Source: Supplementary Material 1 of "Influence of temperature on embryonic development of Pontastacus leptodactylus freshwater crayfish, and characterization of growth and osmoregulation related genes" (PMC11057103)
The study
The authors removed eggs from wild-caught, egg-bearing females of the narrow-clawed crayfish, incubated them artificially in aerated flasks at 17 °C, staged the embryos by their morphology under a stereoscope, then kept some at 17 °C and moved others to 22 °C. They measured expression of a growth factor receptor gene (FGFR4) and an ion-pump gene (Na+/K+-ATPase α-subunit).

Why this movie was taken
It supplements the description of embryonic development with a view of an embryo in its egg. It is a single-panel colour view, apparently taken through the stereoscope; no fluorescent marker or stain is mentioned. The paper does not state this egg's percentage developmental stage, incubation temperature or date, and does not label the structures in the frames. Frame interval, playback speed and scale are not given, and no clock or scale bar is visible in the first and last frames.

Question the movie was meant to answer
Is there any movement inside the embryo at this stage, and if so, where is it and does it have a regular pattern?

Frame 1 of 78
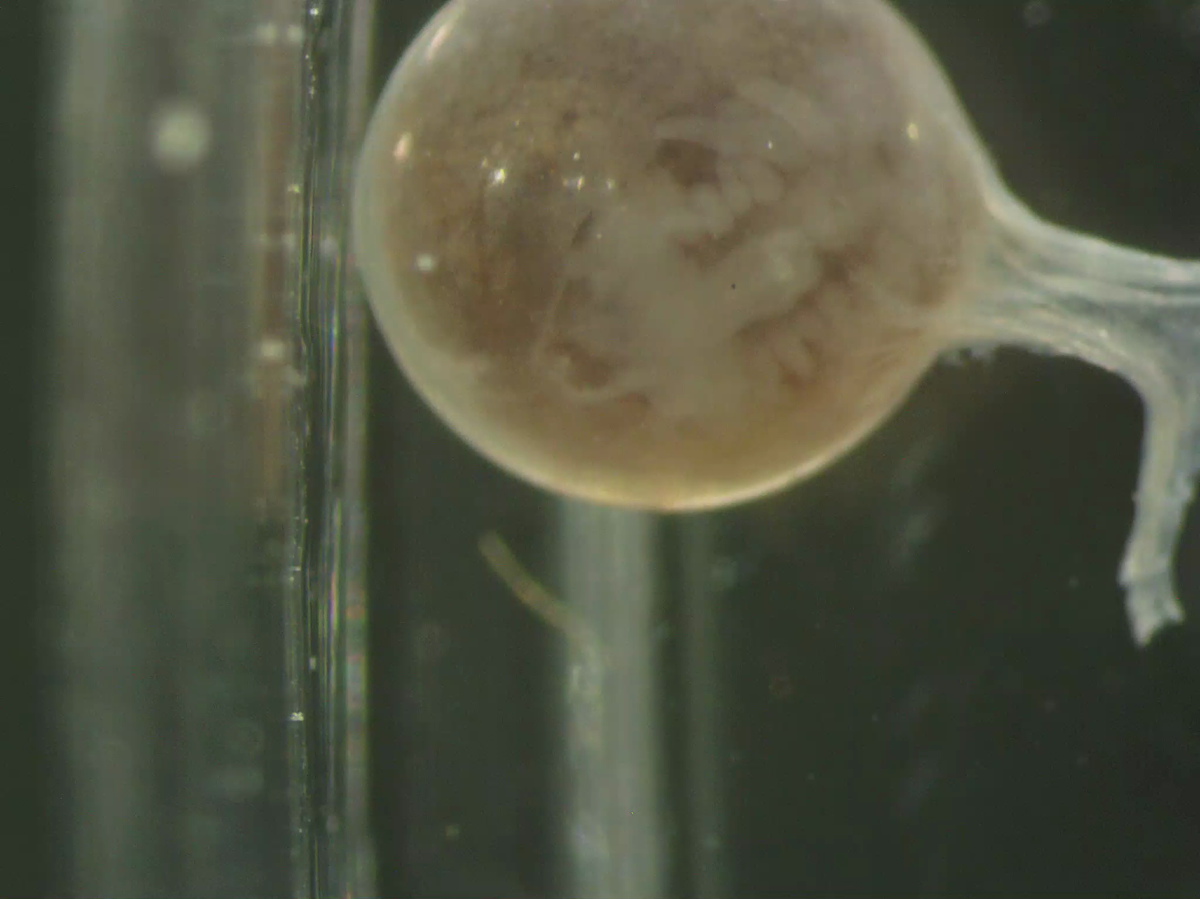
A crayfish embryo is developing inside its egg, living on maternal yolk and exchanging gases through the egg coverings. The fibrous, pale stalk gathered from those coverings is the tether that normally ties the egg to the mother's swimmerets, where she fans it with water; here its torn free end fits an egg removed for artificial incubation.

Inside, unstained contrast separates brown, light-absorbing yolk from whitish, scattering embryonic tissue. That tissue already forms a broad pale body with rows of finger-like lobes beside it, probably developing appendages folded against the yolk, so the germ band has passed the flat-disc stage and organs are taking shape. Much yolk remains, and no large pigmented eye is evident; the tiny dark speck on the pale tissue could be early pigment or a particle. I would guess mid-development, but the stage is not given.

In decapods generally, a dorsal heart starts beating well before hatching, driving hemolymph through open spaces, while gut and limb muscles begin to twitch. The movie asks whether any such activity has begun. A heart should pulse rhythmically in one fixed place, whereas twitches would be irregular, and drift would carry the whole egg. This single frame cannot yet show which, if any, is happening.

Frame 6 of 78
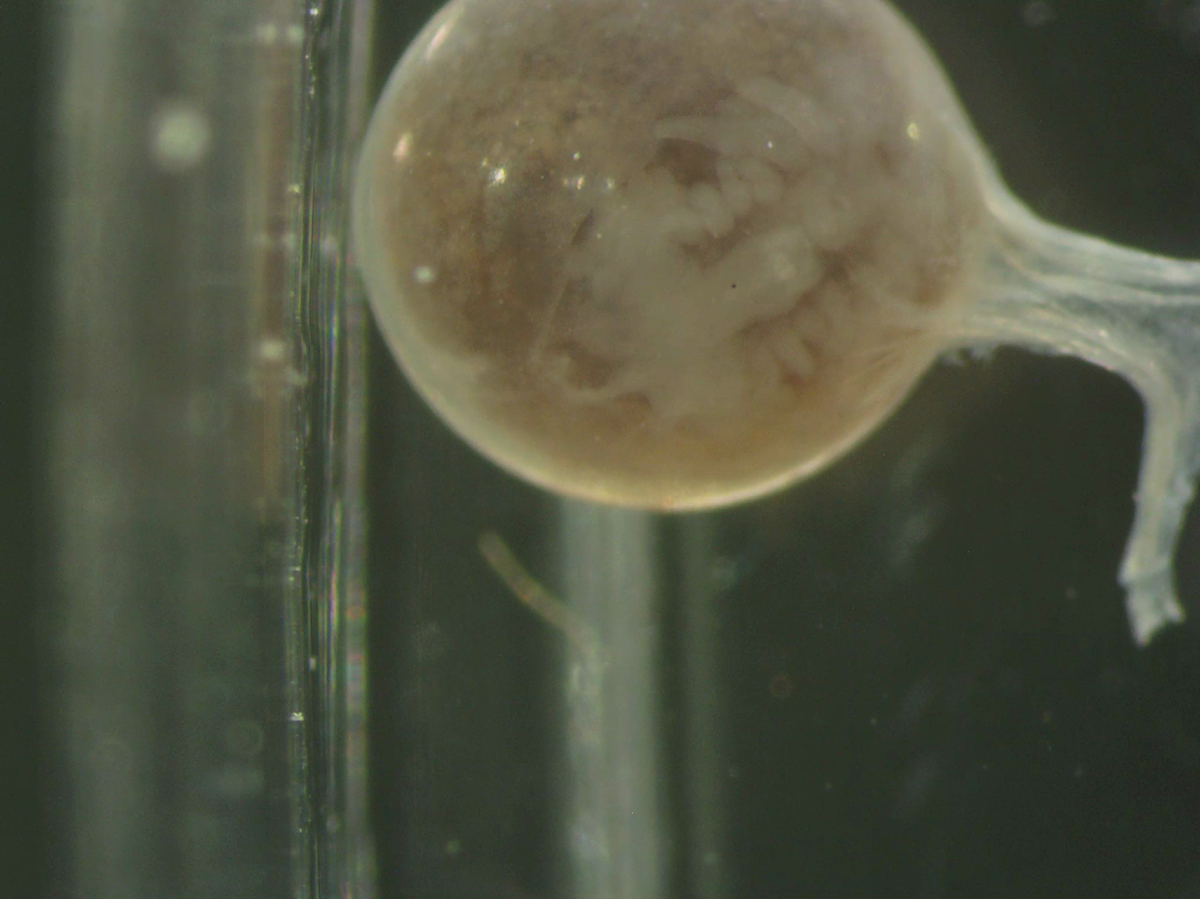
The embryo holds still over this short interval. The pale body, the finger-like lobes beside it and the yolk borders keep the same shape and spacing, with no convincing beat or twitch; the slightly crisper tissue detail now looks like image quality rather than growth. The egg and its torn stalk also stay put, so a later local displacement should stand out from whole-egg drift.

The one steady motion is a small pale spot over the yolk, which slides slowly in one direction while the tissue around it does not move. That is probably a particle in the water in front of the egg, not circulating hemolymph, which would more likely advance in pulses along a tissue space. The dark speck stays fixed relative to the embryo, which argues against a freely drifting particle but does not prove pigment.

This stillness does not rule out a heartbeat: with no frame interval given, these frames may fall between beats, or the heart may lie out of view.

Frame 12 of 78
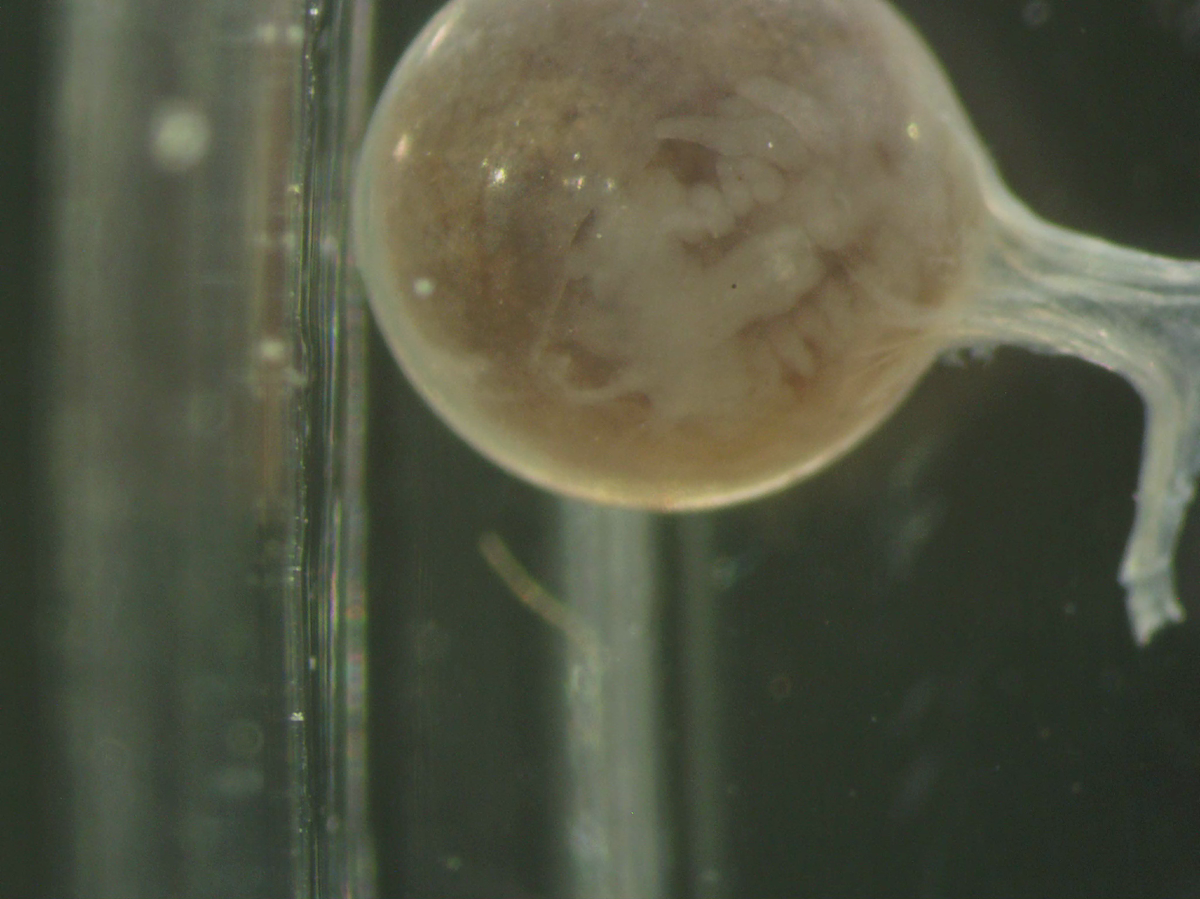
The embryo makes its first clear internal movements, two brief jerks three frames apart, at frames 7 (weak) and 10 (stronger). Each is strongest on the side of the pale body away from the stalk, where a thin pale rim encloses a pocket of yolk. The rim and pocket shift toward the main yolk mass by up to about 0.2% of the egg's width and are back in place one frame later. The blunt tip of the pale body and the lobes nearest the stalk are tugged the same way, less strongly, while the egg outline, stalk and surface glints stay still.

A stroke that springs back at once, confined to tissue inside a still egg, fits a muscle contracting better than settling yolk. In decapods generally the heart lies dorsally at the rear of the thorax, so if the blunt-tipped lobe is the abdomen folded forward, the pulsing corner near its base is a plausible heart site. Two strokes cannot establish a rhythm, and a gut or limb twitch is still possible.

The pale spot slides on smoothly with no step at either jerk, which fits a particle in the water better than pumped hemolymph.

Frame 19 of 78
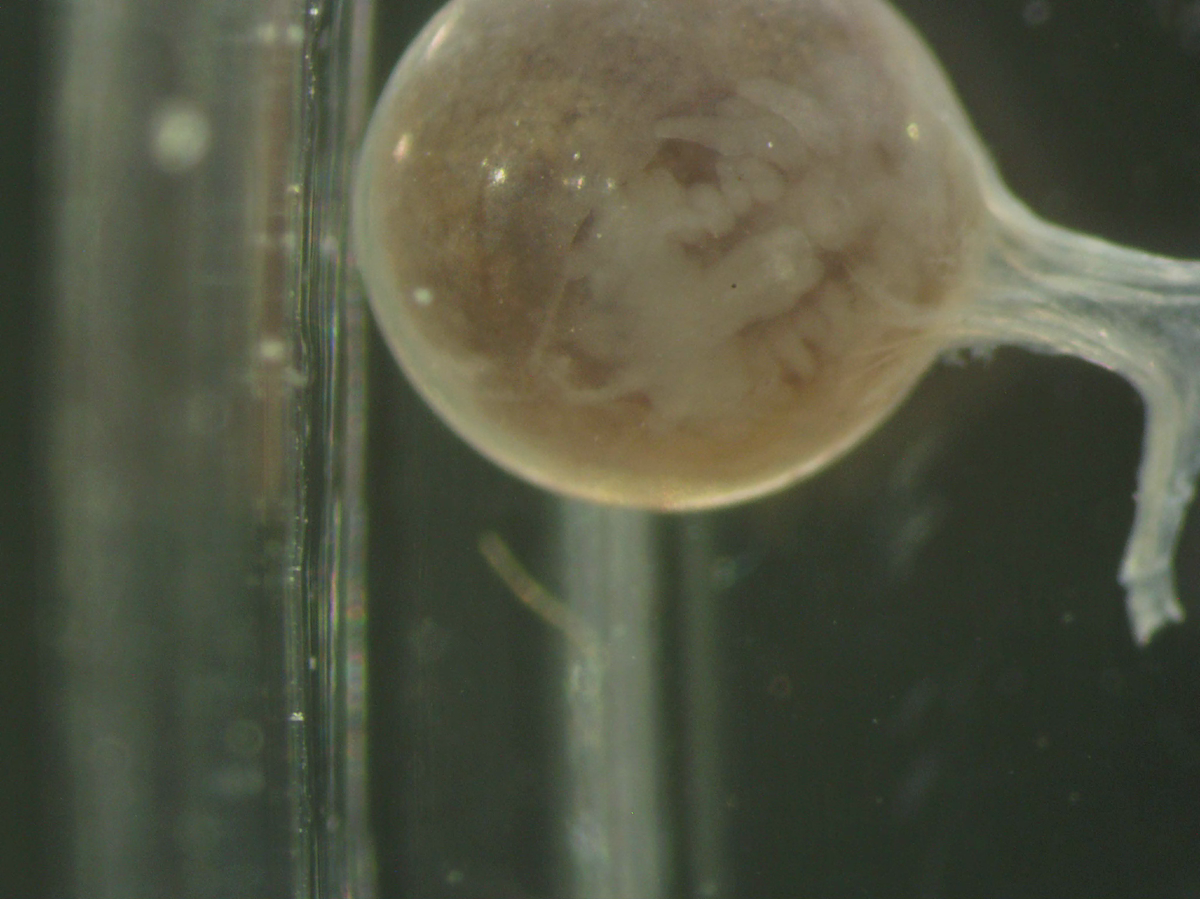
The embryo is beating. Three more strokes, at frames 13, 16 and 18, repeat the earlier jerk in the same place, so the movement is now regular at one stroke every two to three frames. Each time the rim of the far-side yolk pocket and the tissue beside it jump toward the yolk mass, by about 0.2-0.3% of the egg's width, and return by the next frame. The blunt tip and the lobes nearest the stalk are pulled along with them, and the egg outline, glints and stalk do not move. One pump tugging soft neighbouring tissue fits this better than separate limb twitches, which should be irregular and strongest in the limbs. I read it as the heart, or tissue directly moved by it, although the heart wall itself cannot be made out.

The yolk crescent along the egg's lower margin has also darkened slowly by about 2% and starts to recover near frame 19. That could be yolk or tissue shifting under it, but light alone could do it. The pale spot keeps sliding without following the beat, so it does not carry the pulse.

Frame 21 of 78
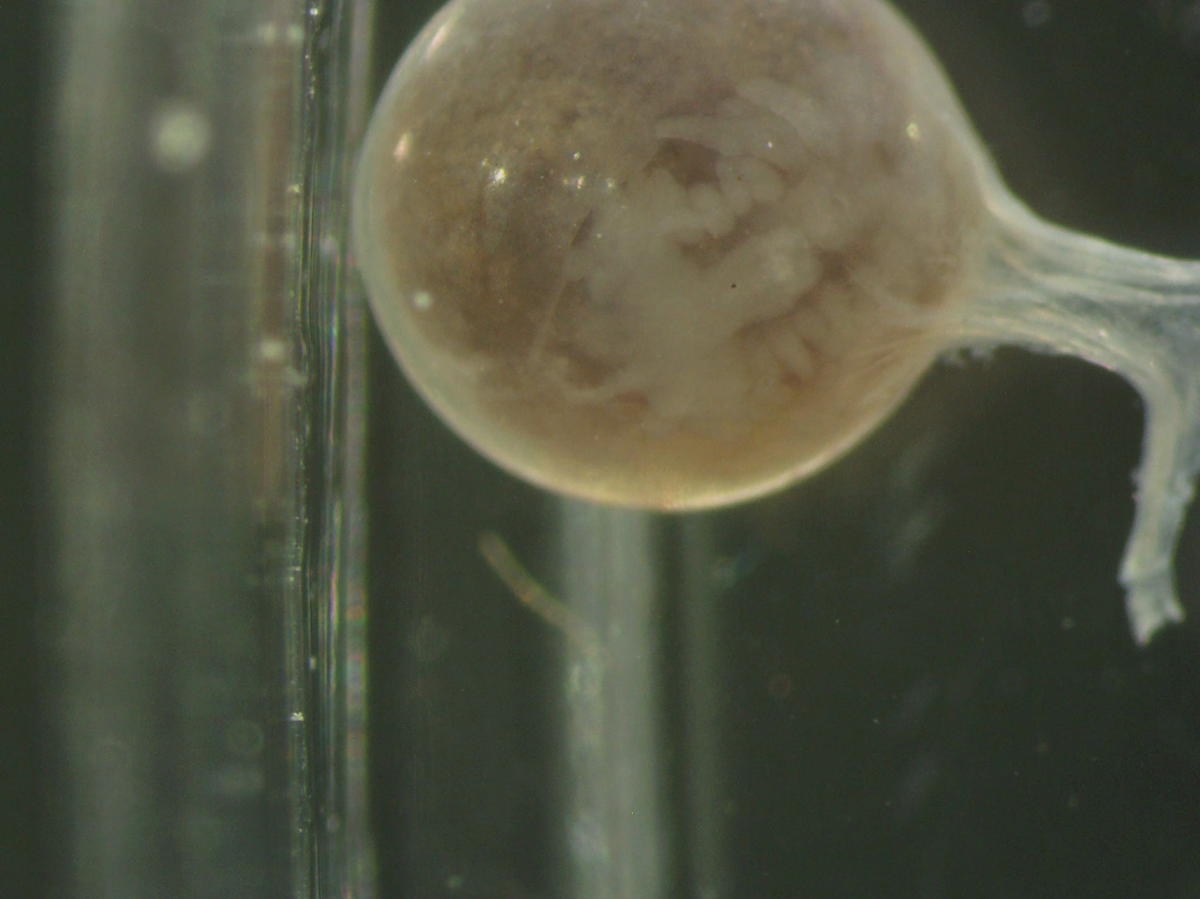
The embryo beats again within this very short interval. At frame 21 the rim of the far-side yolk pocket jumps toward the yolk mass by about 0.3% of the egg's width, one of the largest strokes so far, three frames after the last. The strand beside the pocket, the blunt tip and the lobes nearest the stalk are drawn the same way by smaller amounts, while the egg outline, surface glints and stalk stay fixed. The pull therefore seems to converge on the far-side corner of the body, as expected if a contracting heart there draws soft tissue toward itself.

The yolk crescent along the lower margin brightens rapidly over the same frames, after its slow dimming. The brightening spreads across the crescent and began before this stroke, so it is a slower, separate change. It may reflect yolk or tissue shifting under the surface, though the tissue shift is small and a lighting effect is not excluded.

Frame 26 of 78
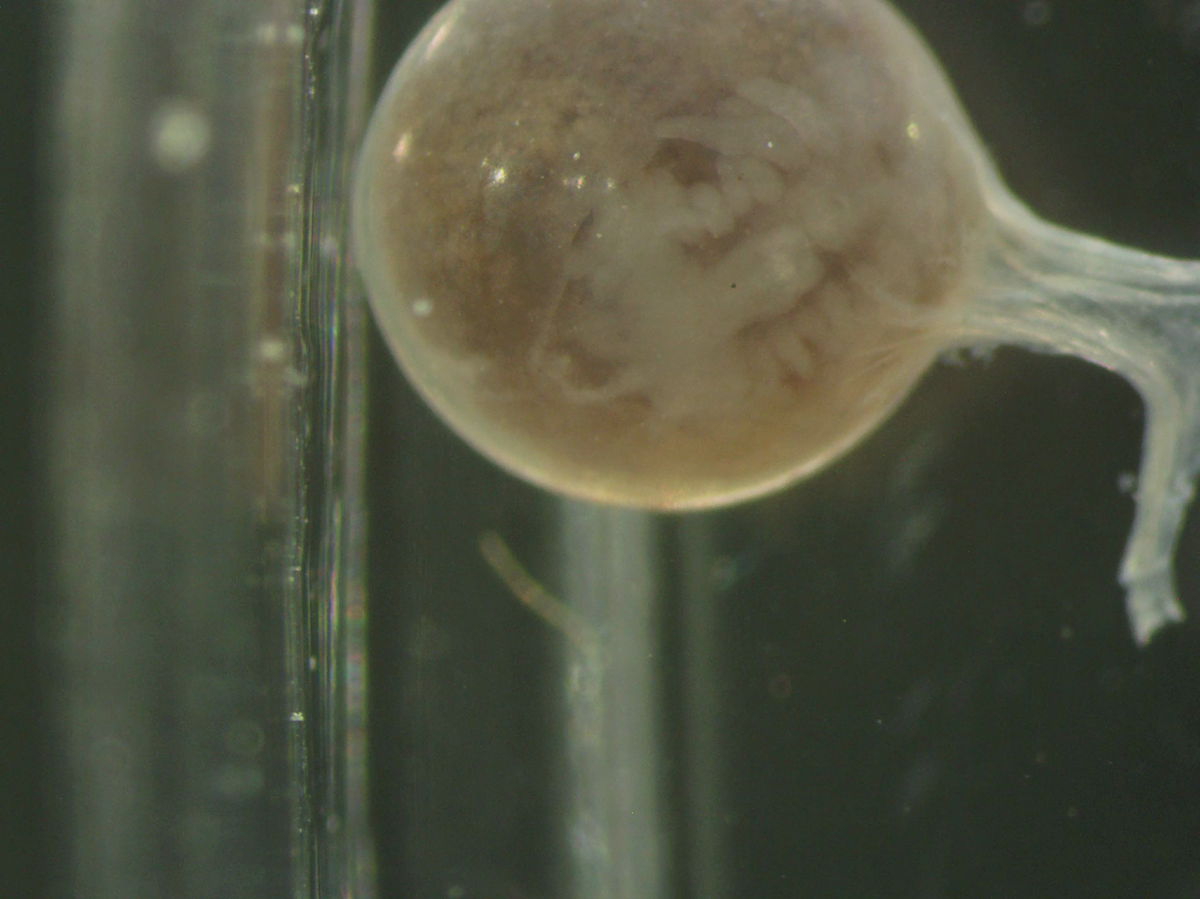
The embryo's pulse continues. The tissue relaxes straight after the previous stroke, contracts again at frame 24 and is back by frame 25. The change in outline of the thin pale rim around the far-side yolk pocket is this stroke: the rim shifts toward the yolk mass by about 0.3% of the egg's width and returns, and the strand, blunt tip and lobes nearest the stalk move with it. The egg outline, glints and stalk do not. A fast contraction and an equally fast return, repeated at the same site every two to three frames, is what a beating heart should do; settling yolk would not spring back.

The yolk crescent by the lower margin stays bright until frame 24 and then fades toward its earlier level, slower than the beat and unrelated to single strokes. The pale spot keeps creeping one way without pulses, so it gives no view of hemolymph being pumped.

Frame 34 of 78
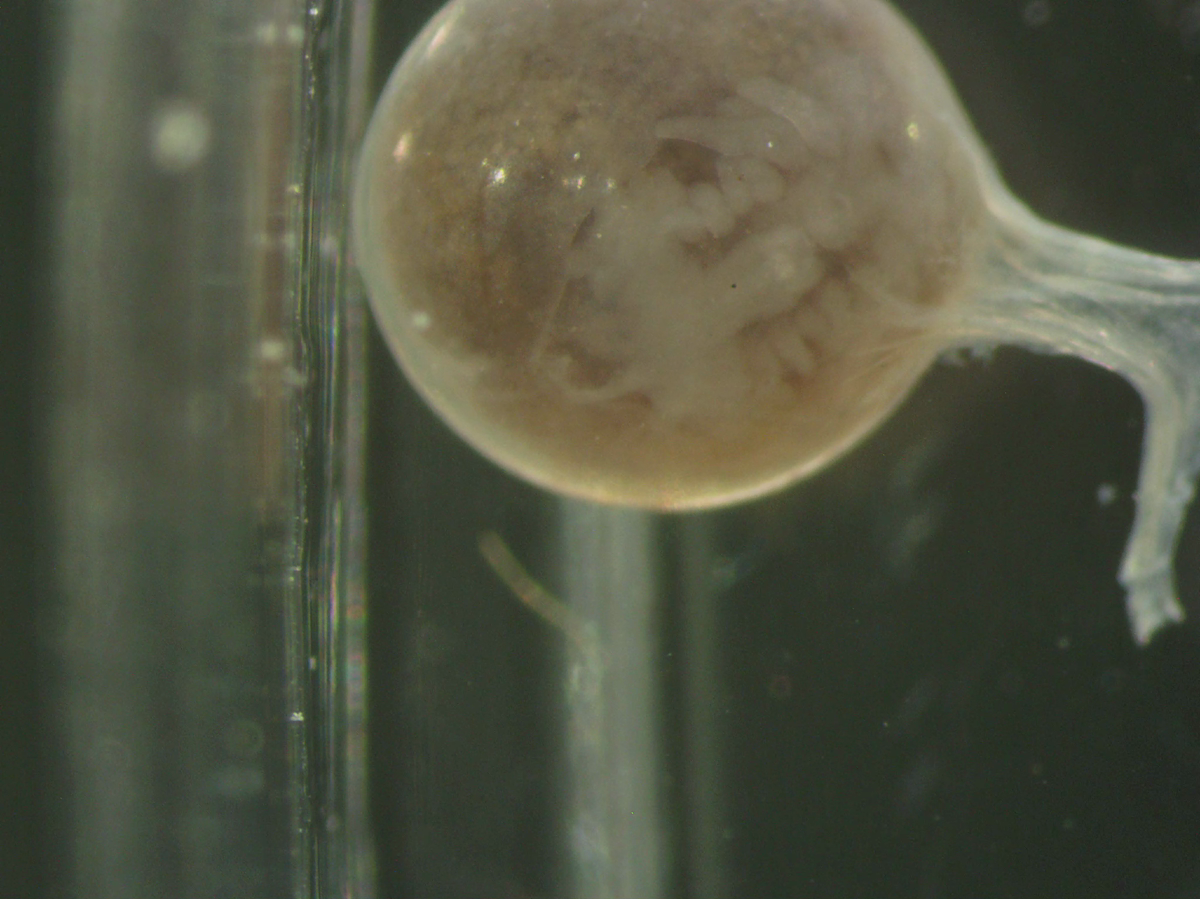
The embryo keeps beating, but the strokes vary in size. Clear ones fall at frames 27 and 33 and a faint one at frame 30, so the three-frame spacing holds even when a stroke is small. Each starts at the rim of the far-side yolk pocket, and the rim does have a return stroke, complete by the next frame. A faint stroke may mean a weaker contraction, or simply that the frame missed its peak; the two cannot be told apart, because each stroke lasts about one frame.

Outside the embryo, a pale particle emerges in open water beside the stalk's torn end and drifts steadily toward the egg, while the spot over the yolk continues its own slow slide. Neither steps in time with the beat. Because the water carries at least one such particle smoothly, the spot is more likely debris outside the egg than pumped hemolymph.

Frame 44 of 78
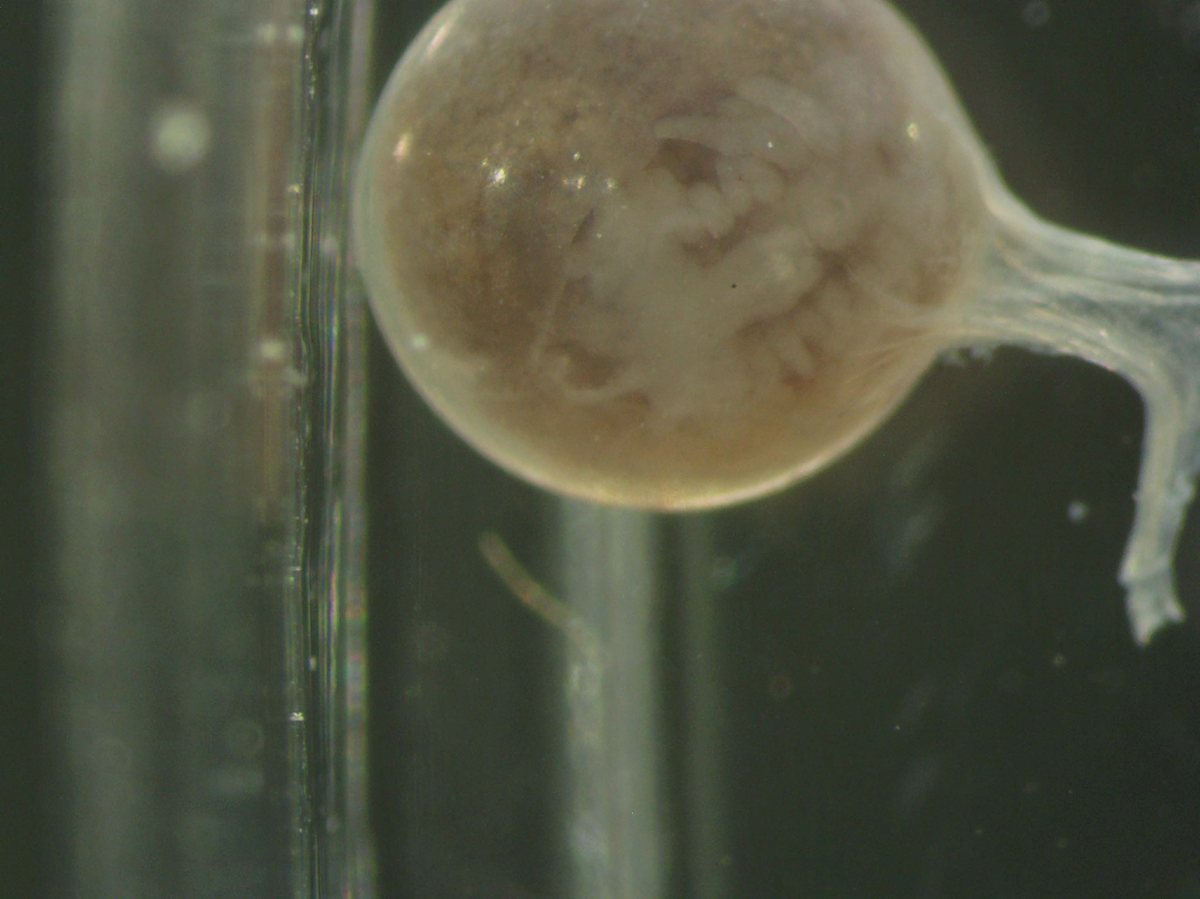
The embryo's visible beat fades. A clear stroke comes at frame 35, then the far-side rim, blunt tip and lobes are almost still until a weak stroke at frame 42. A stroke expected near frames 38-39 is at best a trace. The weak one arrives on the schedule set by the earlier beats, so the pacemaker probably kept going while the strokes became smaller or fell between frames. A short pause cannot be excluded. Crustacean hearts generally are known to slow or pause briefly, but nothing here shows which happened.

The yolk, egg outline and stalk are steady throughout, which makes the quiet stretch a useful comparison: without a stroke, the tissue really is still.

The pale spot has crept on toward the egg's margin, while the particle beside the stalk's torn end and a fainter speck in open water descend by a broadly similar amount. That shared drift strengthens the case for debris moving in the water.

